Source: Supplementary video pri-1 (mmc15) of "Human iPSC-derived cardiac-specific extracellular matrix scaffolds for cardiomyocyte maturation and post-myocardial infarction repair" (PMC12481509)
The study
The authors grow aligned sheets of fibroblasts on finely grooved PDMS, remove the cells, and culture cardiomyocytes differentiated from human induced pluripotent stem cells (hiPSC-CMs) on the matrix left behind. They compare matrix from hiPSC-derived cardiac fibroblasts, adult primary ventricular cardiac fibroblasts (Pri-CF) and dermal fibroblasts, with collagen-I-coated cover glass as a further condition.

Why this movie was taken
By its label it is the first of three videos of hiPSC-CMs on Pri-CF matrix, one of a set recorded after 7 days of culture for image-correlation analysis of cell motion. Single panel, greyscale-looking, apparently transmitted light with no fluorescent marker (the methods call the videos confocal). The first frame is much darker than the last; the paper does not say why. No clock or scale bar is visible; frame interval is not given and many frames are repeats. The paper gives 704 × 532 µm for analysed images, but this file's proportions differ, so its scale is unsure. Groove direction is not marked.

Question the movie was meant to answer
Do the cells on this matrix move, and if so with what timing, direction, extent and uniformity across the field?

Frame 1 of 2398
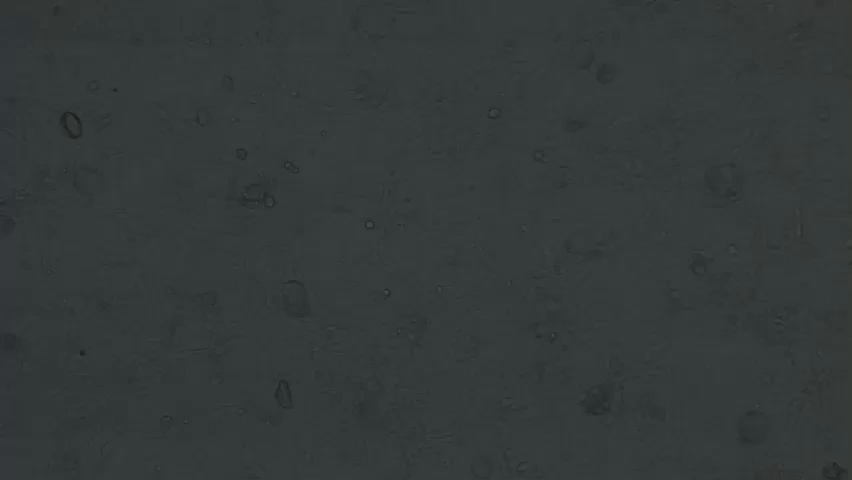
The hiPSC-derived cardiomyocytes here sit on matrix that adult ventricular fibroblasts deposited and then left behind when they were removed. In such cells, spontaneous depolarisation opens L-type calcium channels, the calcium that enters triggers more release from the sarcoplasmic reticulum, and calcium binding to troponin lets myosin pull on actin; reuptake and export then relax the cell. Gap junctions can pass excitation between neighbours, and N-cadherin junctions and integrins carry force to other cells and to the matrix. An aligned matrix can orient myofibrils, so the movie asks whether the cells shorten rhythmically, together and along a shared axis.

One still frame cannot say whether the cells are contracting or resting. With no label, contrast comes only from refraction and absorption, and the dim exposure hides most cell borders, so I cannot confirm a continuous sheet or see sarcomeres. Faint, short streaks run mostly along one axis, which may reflect aligned cells or matrix, though compression could add to them. The scattered rounded and oval bodies are probably dead or poorly attached cells and debris, some out of focus. Those attached to the layer could serve as passive markers: if the cells beneath contract, they should be tugged and then return.

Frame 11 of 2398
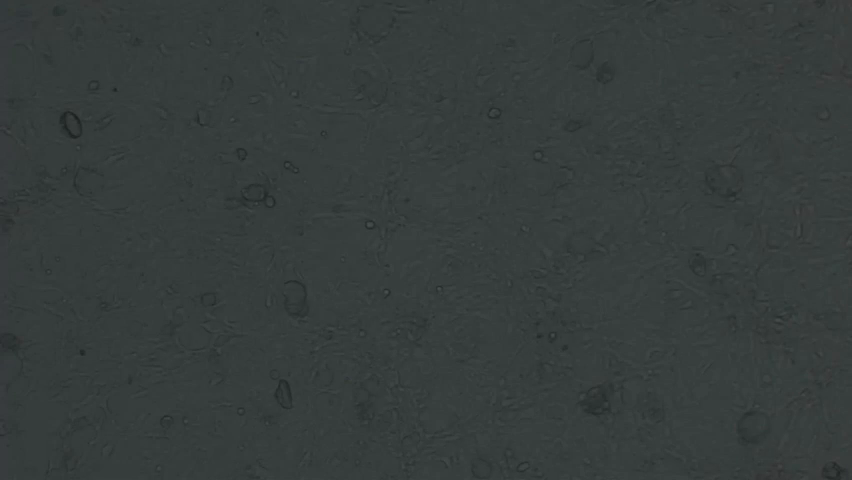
The cardiomyocytes probably contract as this interval ends. By about frame 9 a forked strand at the edge of a smooth area and a ring fringed with short pointed processes are displaced sideways together, while the dark oval stays still. Cells elsewhere in the layer shift at the same moment but in other directions, as expected if calcium-activated cross-bridges shorten many small bundles at once and adhesions carry the pull to their neighbours. The dark oval seems poorly coupled to this pull, so it is a weak marker of contraction.

The reading is tentative because the picture is dark and the encoder is still sharpening detail, which alone would not produce a shared displacement. The sharper view reveals many slender outlines, probably borders of elongated cells or strands of matrix. Many lie near the original streak axis, but others run obliquely or curve around large, faint rings, and cells oriented differently would pull in different directions.

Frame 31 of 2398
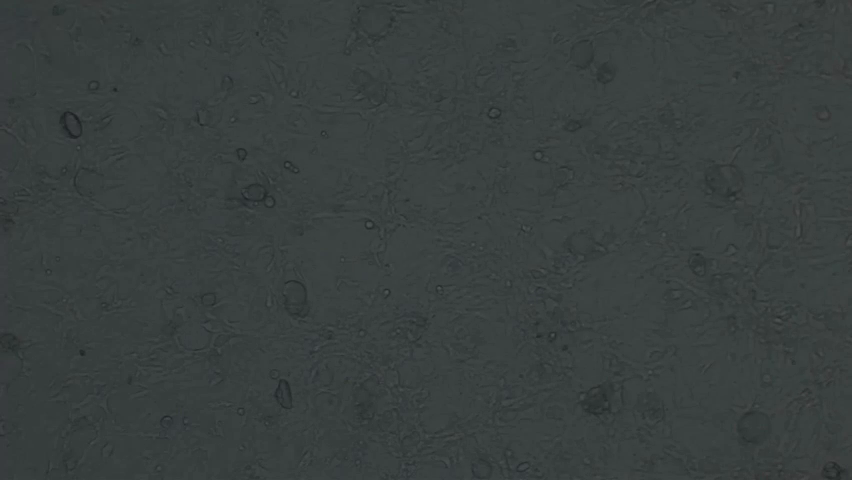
The cardiomyocytes relax. The forked strand and the spiky-rimmed ring, still pulled aside at the start, drift back towards their earlier positions and have almost arrived by frame 29. Return after release is what cells and matrix should do when calcium is pumped back into the sarcoplasmic reticulum, cross-bridges detach, and stretched adhesions, matrix and titin recoil. The dark oval and several round bodies hardly move at all, so they lie outside the pulled bundles or are loosely tethered to them.

The return looks gradual, but the dim video refreshes detail slowly here, so I would not read this stretch as slow relaxation. The field brightens slightly and evenly, which points to illumination or exposure rather than the cells. Slender outlines become a little clearer, including some curving around the large faint rings, and whether these are myocyte borders or matrix strands remains open.

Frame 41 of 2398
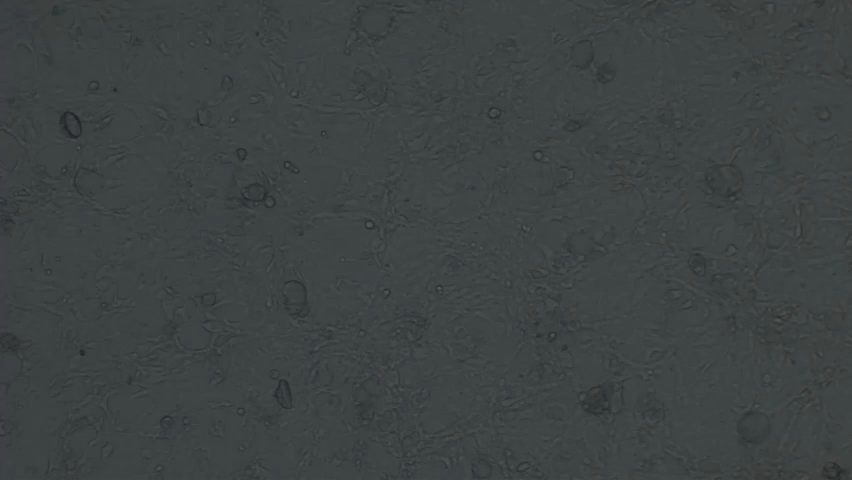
The cardiomyocytes are at rest between beats. After the pull and return already seen, the strands, the rounded bodies and the fine outlines around the large faint ring keep their spacing through the last part of this interval, with any remaining relaxation finished by its beginning. Calcium is probably low in the cytosol and few cross-bridges are cycling while the membrane drifts towards its next spontaneous depolarisation.

Beside that ring, tapered outlines converge on a compact, darker body and fan out along its edge. This looks more like a spread, attached cell than bare matrix strands, so at least some of the slender outlines are probably cell borders. Without a label, it could be a myocyte or a non-myocyte carried over from differentiation, and the ring itself could be a vacuole, a bleb or a gap that cells border.

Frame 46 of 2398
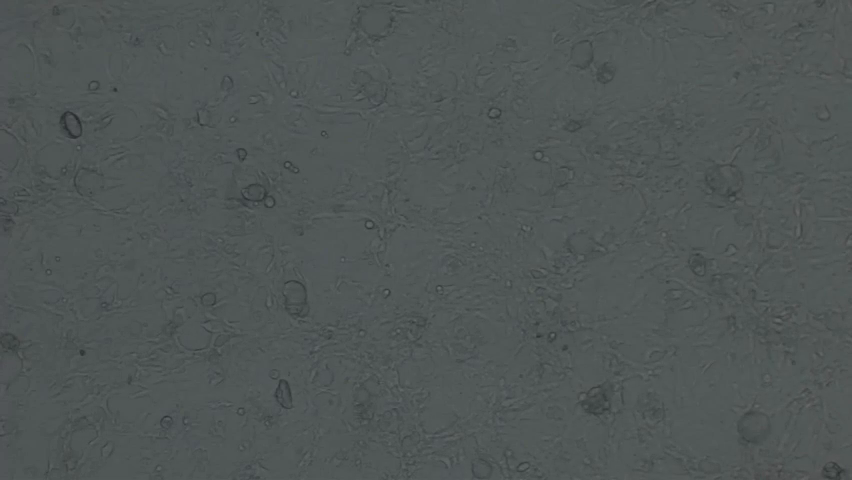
The cardiomyocytes are still resting at frame 45, the last frame I can measure before this moment. The strands, the spiky-rimmed ring and the outlines between the rounded bodies hold their relaxed positions, so no contraction has begun by then. This stillness is the filling-like phase of the cycle, with low cytosolic calcium and little cross-bridge force, not a sign that the layer is silent.

The whole field brightens evenly in place, so this is an exposure change, not a cell response, and it could disturb an image-correlation signal without any movement. The added light makes several large, smooth, pale-centred rings near the dark oval easier to see, with slender outlines bending past some of them. Their recurrence makes a lone damaged cell an unlikely explanation; they may be fluid-filled blebs or vacuoles, gaps bordered by cells, or rounded cells out of focus, and the frames cannot decide between these.

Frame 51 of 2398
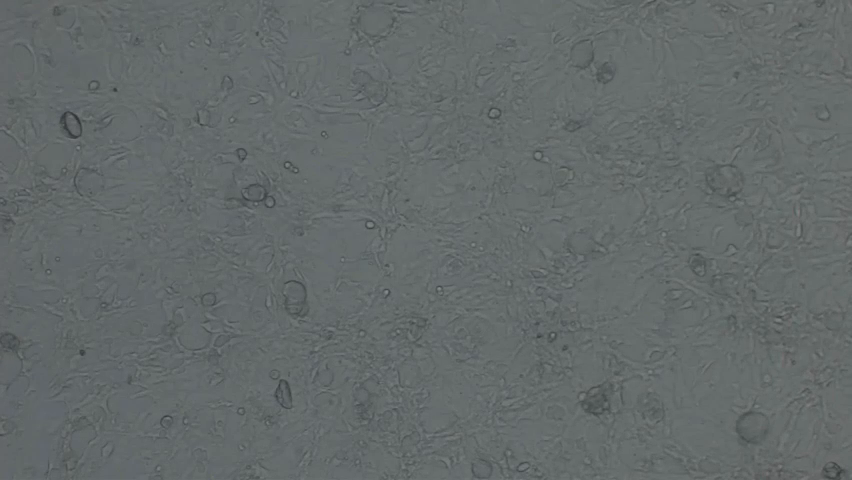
The cardiomyocytes contract. Within about four frames, bundles bordering a clear area at the edge of the field beside the dark oval, the forked strand at the smooth patch and the spiky-rimmed ring all shift together, each in its own direction. Spontaneous depolarisation has probably opened L-type calcium channels, and calcium release has let myosin shorten the cells; gap junctions and mechanical links can make separate bundles act together. The dark oval stays put, so it is not held in the pulling network. The exposure also steps up here, but a brightness change cannot move different places in different directions.

The clearer view shows an uneven layer: slender, probably cellular outlines crowd in some areas, while a smooth patch between the oval body and the lobed body is bordered by fine bundles. That patch may be thinly covered matrix or one very flat cell. If it is a gap, excitation would have to travel around it.

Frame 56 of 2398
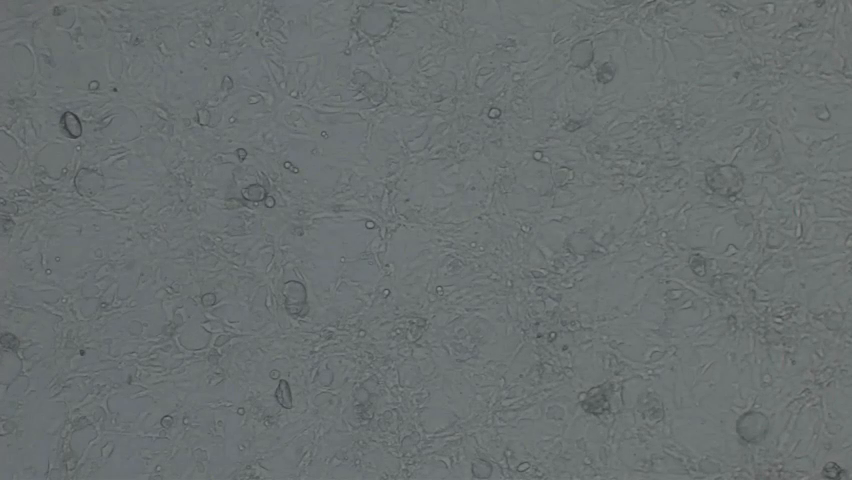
The cardiomyocytes hold their contraction. The bundles at the edge of the field, the forked strand and the spiky-rimmed ring stay displaced by nearly the full amount through this interval, so calcium-activated cross-bridges are probably still bearing tension before calcium is cleared. Comparing only these frames would look like stillness, because the layer is near the plateau of its shortening at both ends.

A further slight, even brightening is again exposure rather than a cell response. The smooth patch beside the lobed body persists with fine bundles along its border, so it is probably a real feature of the layer rather than an encoding artefact. The forked strand attached to its edge is displaced with the beat, which shows that force reaches the border of the patch. Whether the patch is bare matrix or one very flat cell, and so whether it interrupts electrical coupling, remains open.

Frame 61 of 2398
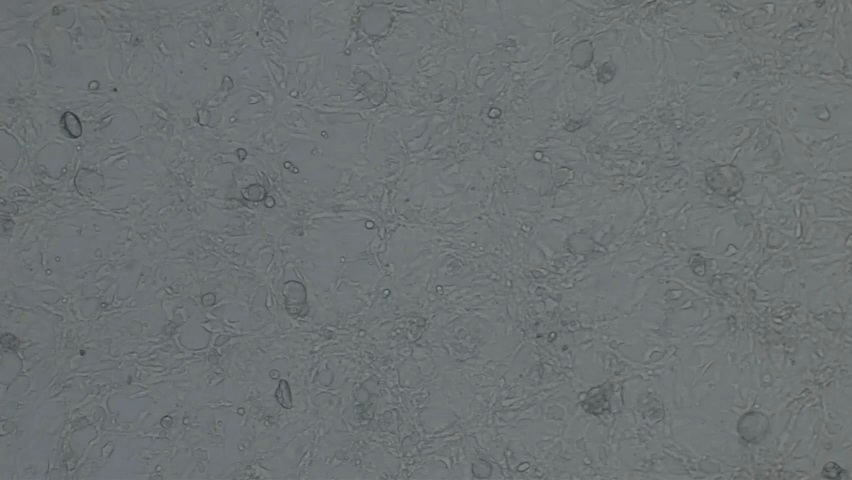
The cardiomyocytes relax quickly. By frame 61 most of the displacement of the edge bundles, the forked strand and the spiky-rimmed ring has gone, and only a small remainder is left in places such as the pale area beside the dark oval. Removal of calcium from the cytosol, chiefly back into the sarcoplasmic reticulum, would let cross-bridges detach, and stretched cells and matrix would spring back. The return occurs across the pulled network together, which argues that the contraction was shared rather than local.

Rims and outlines that only sharpen do so in place and reflect the video refreshing detail. Beside one ring below the dark oval, fine, nearly parallel strands cross a smooth area in both frames. They could be actin bundles or folds in a thin, spread cell, or fibres of the fibroblast matrix. Smooth areas are therefore not necessarily empty, but without a label I cannot tell whether this one contains cells able to conduct excitation.

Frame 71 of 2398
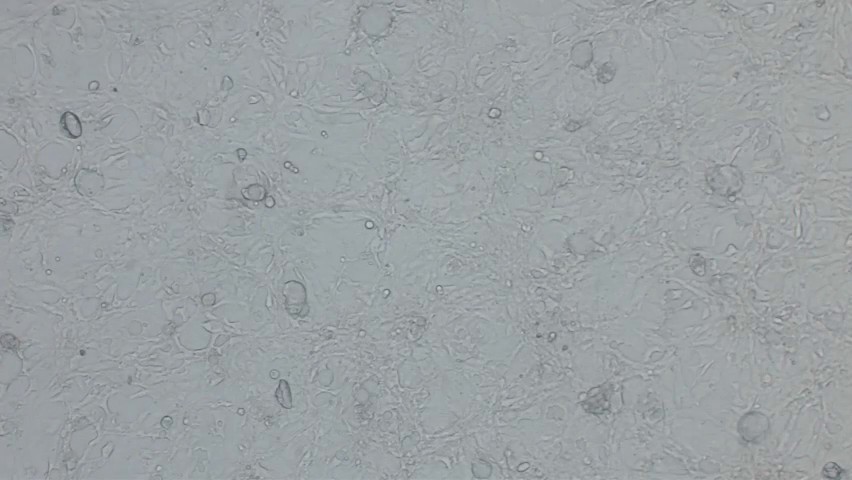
The cardiomyocytes finish relaxing and enter rest. The last small displacement, in the pale area beside the dark oval and at the forked strand, disappears by about frame 69, and the layer then holds still. A fast return followed by a slow tail is also described in other hiPSC-CM sheets, which separate fast and slow relaxation (PMC7511828); here the tail could come from the last calcium removal or from viscous recoil of cells and matrix.

The illumination or exposure rises sharply, but the brightening is field-wide and leaves outlines in place, so it says nothing about calcium or contraction. Even in better light, the smooth patch shows no clear nucleus or internal cell border, only thin strands reaching in from its edge. That slightly favours thinly covered matrix over a single flat cell, although unlabelled nuclei are easily missed. Border bundles could carry force around a gap, but would conduct excitation only if they contain coupled cells.

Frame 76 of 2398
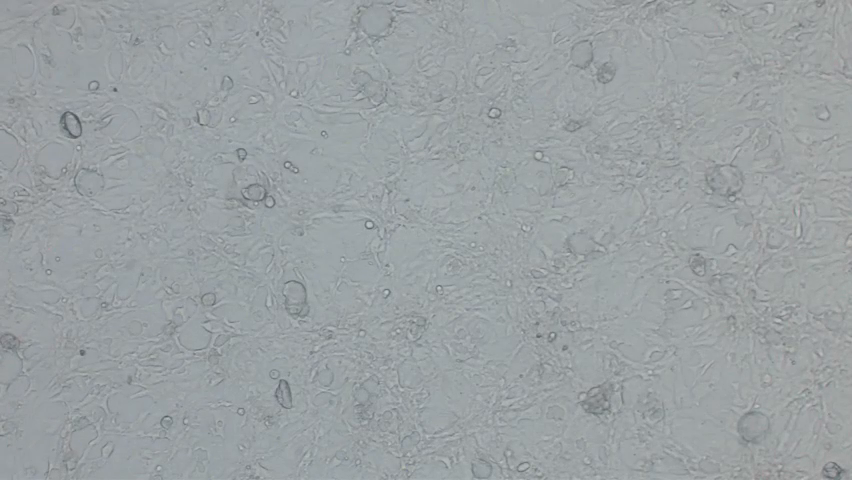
The cardiomyocytes rest between beats, and because brightness is almost unchanged, this is a clean view of the relaxed layer. The forked strand, the edge bundles and the spiky-rimmed ring, all displaced in the last contraction, now hold their resting positions. This is what low cytosolic calcium and little cross-bridge force should look like, and the previous pull and return make simple quiescence the wrong reading.

Inside the smooth patch, a small body sits where thin strands meet and keeps its place relative to the border. This confirms only that the surroundings are relaxed, since nothing is pulling on it at present. The strands could be cell processes or matrix fibres, so they do not settle whether the patch is bare or can conduct excitation.

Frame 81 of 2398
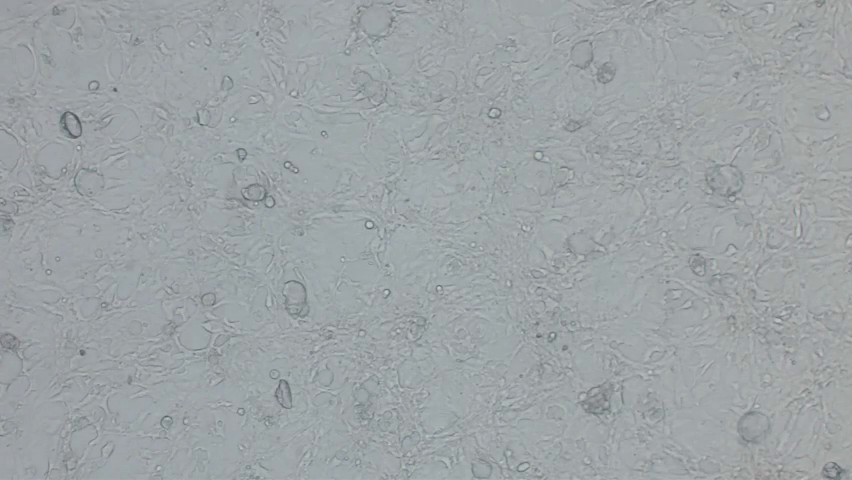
The cardiomyocytes remain in the resting phase. The edge bundles, the forked strand, the tapered cell beside the large pale ring and the small round body beyond its rim all keep the positions to which they returned after the last beat. Brightness is nearly constant, so exposure is not hiding a contraction. The rest already lasts longer than the shortening did, so the layer spends more of its cycle relaxed than contracted. That is the usual balance when a slow diastolic depolarisation has to reach threshold before the next action potential, although no voltage is reported here.

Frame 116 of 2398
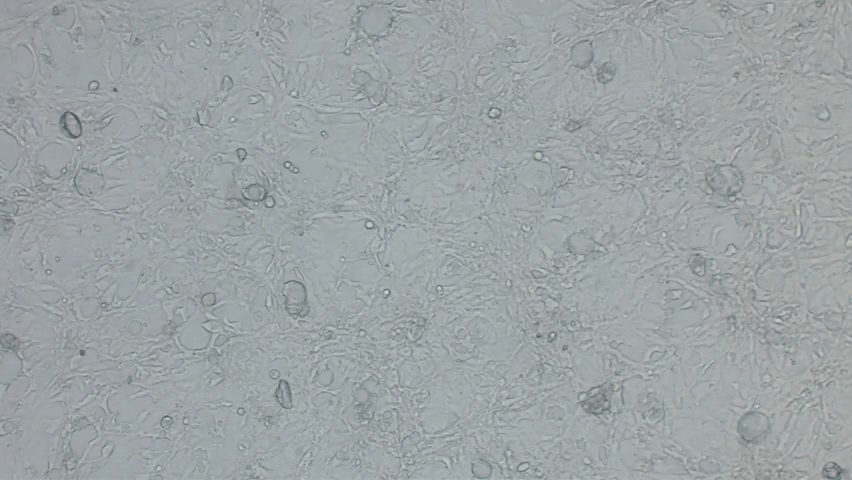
The cardiomyocytes complete another beat. They begin to shorten at about frame 91, stay near full shortening until about frame 101 and are largely relaxed by frame 109. The onset follows the previous one by about 44 frames, so the beating looks rhythmic, and the same edge bundles, forked strand and spiky-rimmed ring move in the same directions as before. Repeated recruitment of the same network fits a spontaneous pacemaker driving coupled cells; hiPSC-CMs often fire on their own because they have little inward-rectifier potassium current (PMC10751953). Whether this culture was paced is not stated.

In the crowded band, the cluster of small dark bodies, the granular clump and the rounded body with a pointed process are pulled only slightly and return, so force does reach them. The band borders another broad, smooth area, so the unevenness is not confined to one patch, and excitation may have to follow the crowded cells.

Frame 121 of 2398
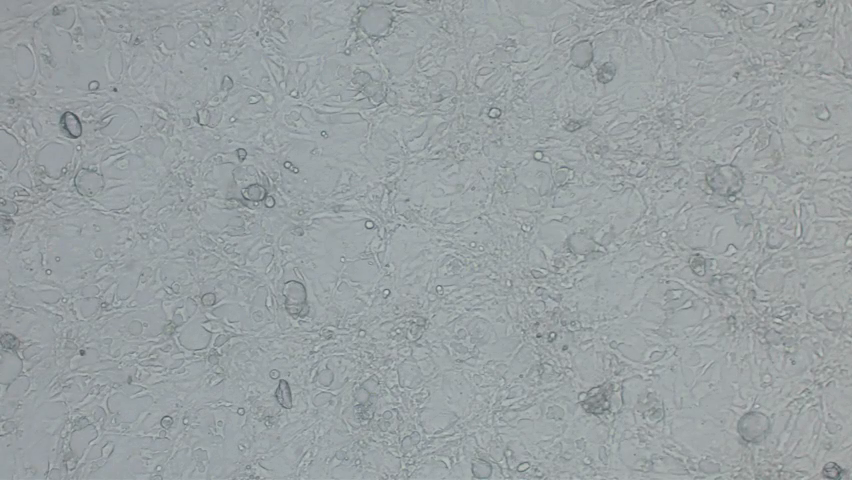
The cardiomyocytes are in late relaxation and rest. The last traces of the preceding contraction fade, and the oval body with its attached sphere, the paired spheres, the lobed body and the large ring below the dark oval keep their spacing. A slight, even dimming is an exposure change rather than a cell response.

Beside that ring, the smooth area crossed by nearly parallel strands contains a small oval outline with a spot inside, in the same place in both frames. It resembles a nucleus with a nucleolus, so this area is probably a broad, thin cell and the strands may be its stress fibres or membrane folds. A flat myocyte would shorten along such bundles when it beats, whereas a fibroblast-like cell carried over from differentiation would mostly be pulled by its neighbours. Stillness in this resting phase cannot choose between them, and the oval could also be a vacuole.

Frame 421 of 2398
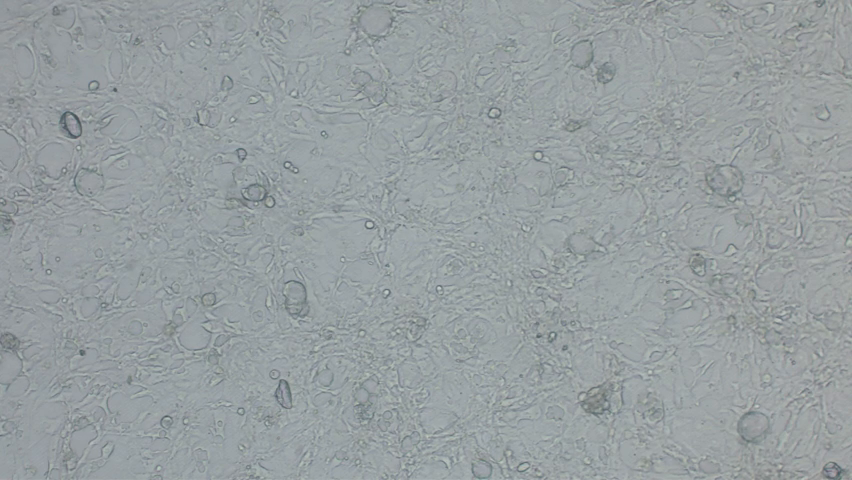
The cardiomyocytes beat seven times in this stretch, 40–48 frames apart, and are almost fully relaxed again as it ends. Each beat shortens the layer within about four to eight frames, holds it for roughly ten and lets it go. The edge bundles beside the dark oval move most, by about 0.2% of the field width, while the oval itself does not follow. Other bundles move less and in different directions, so many small groups of myocytes pull along their own axes yet in the same rhythm. Every beat returns to the same resting position, so there is no net creep, migration or detachment.

Beside the ring, the small oval with its inner spot persists, which fits a nucleus in a broad, thin cell, though a stable vacuole would look similar. The strands around it shift slightly with the beat. They could be pulled by neighbouring myocytes or shorten a little themselves.

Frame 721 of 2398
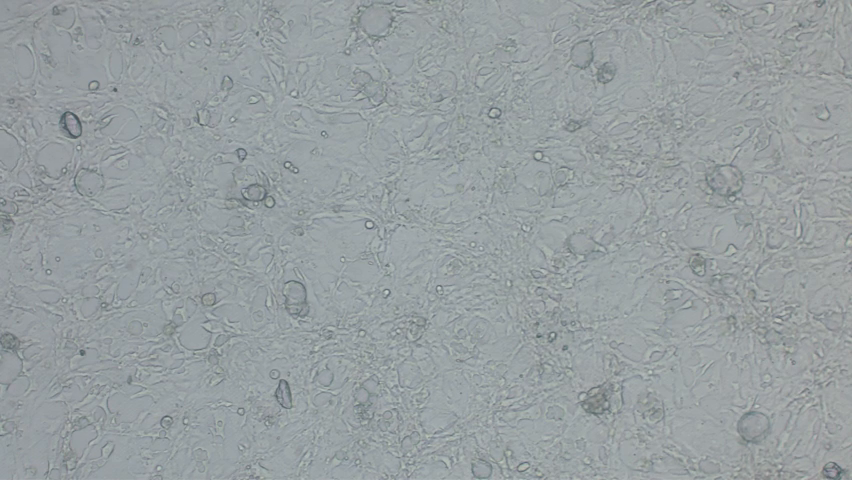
The cardiomyocytes keep beating, with seven contractions in this stretch. Most follow each other by 40–48 frames, but one short contraction is followed by the next after only about 32 frames. That could be a premature beat, with calcium not yet fully reloaded, or a few frames lost from the recording, which would shorten both the beat and the interval; the frames cannot tell. The rhythm then continues at its former spacing, and the layer is relaxed as the stretch ends.

The ring fringed with pointed processes shows how force reaches a cell-bordered structure: with each beat it is pulled sideways and returns, carrying its processes with it. Cells attached around the rim are therefore mechanically linked to contracting bundles. The lobed body is also tugged slightly, while the elongated dark body stays still. The clear interior and cell-like border slightly favour a gap bounded by spread cells over a bleb or vacuole.

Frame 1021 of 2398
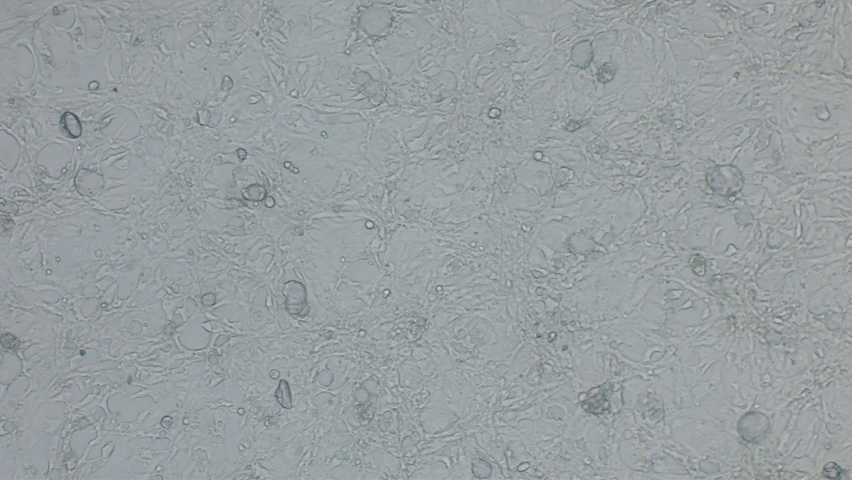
The cardiomyocytes beat seven more times, again about 44 frames apart, and are almost relaxed at the end. The shortening keeps a similar amplitude from beat to beat, so the layer shows no sign of running down or fatiguing here.

The smooth patch shows where the force goes. At its border, the forked strand is drawn to one side by each contraction and returns, and the small sphere nearby moves with it by about half as much. These are therefore attached to the contracting network, whether they are cell processes or matrix fibres that cells pull on. Inside the patch there is little detail to follow, so I cannot say whether it is passive. Between beats the strands return to the same place and neither lengthen nor retract, so cells at the border are not visibly spreading into the patch. Because the real time is unknown, this cannot rule out migration over hours.

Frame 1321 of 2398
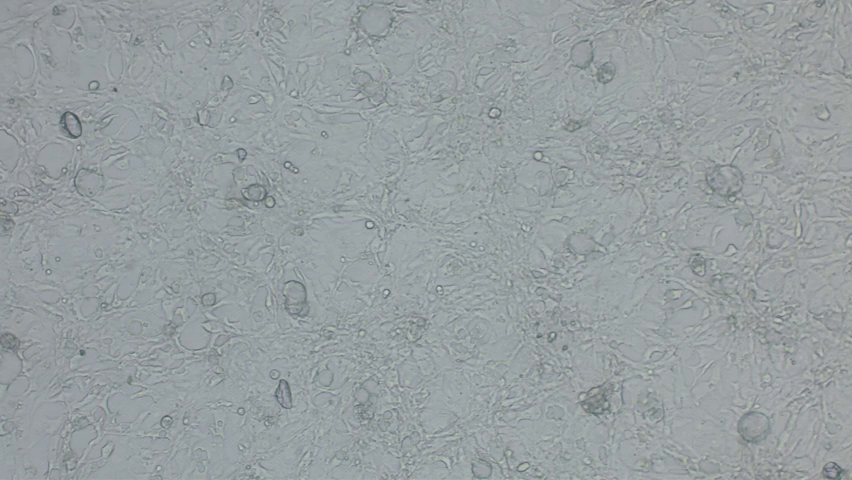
The cardiomyocytes beat seven times, and the stretch ends while they are relaxing: the displacement is nearly full just before the last frame and has fallen to about a third in most places by it. The pale, rounded area beside the dark oval, with pointed processes along one side, lags slightly behind the bundles in this return, perhaps because it recoils passively or because local cells relax more slowly.

That area shifts with every beat and returns, while the dark oval beside it does not follow and the ring below it barely moves. Force is therefore passed unevenly over short distances, according to which structures are anchored to contracting cells. Between beats the ring and the rounded area neither swell nor shrink. In other cells, actomyosin-driven blebs usually expand and retract within a minute or two, so active blebbing is unlikely if enough real time has passed; stable vacuoles, static blebs or gaps held open by spread cells would all still fit.

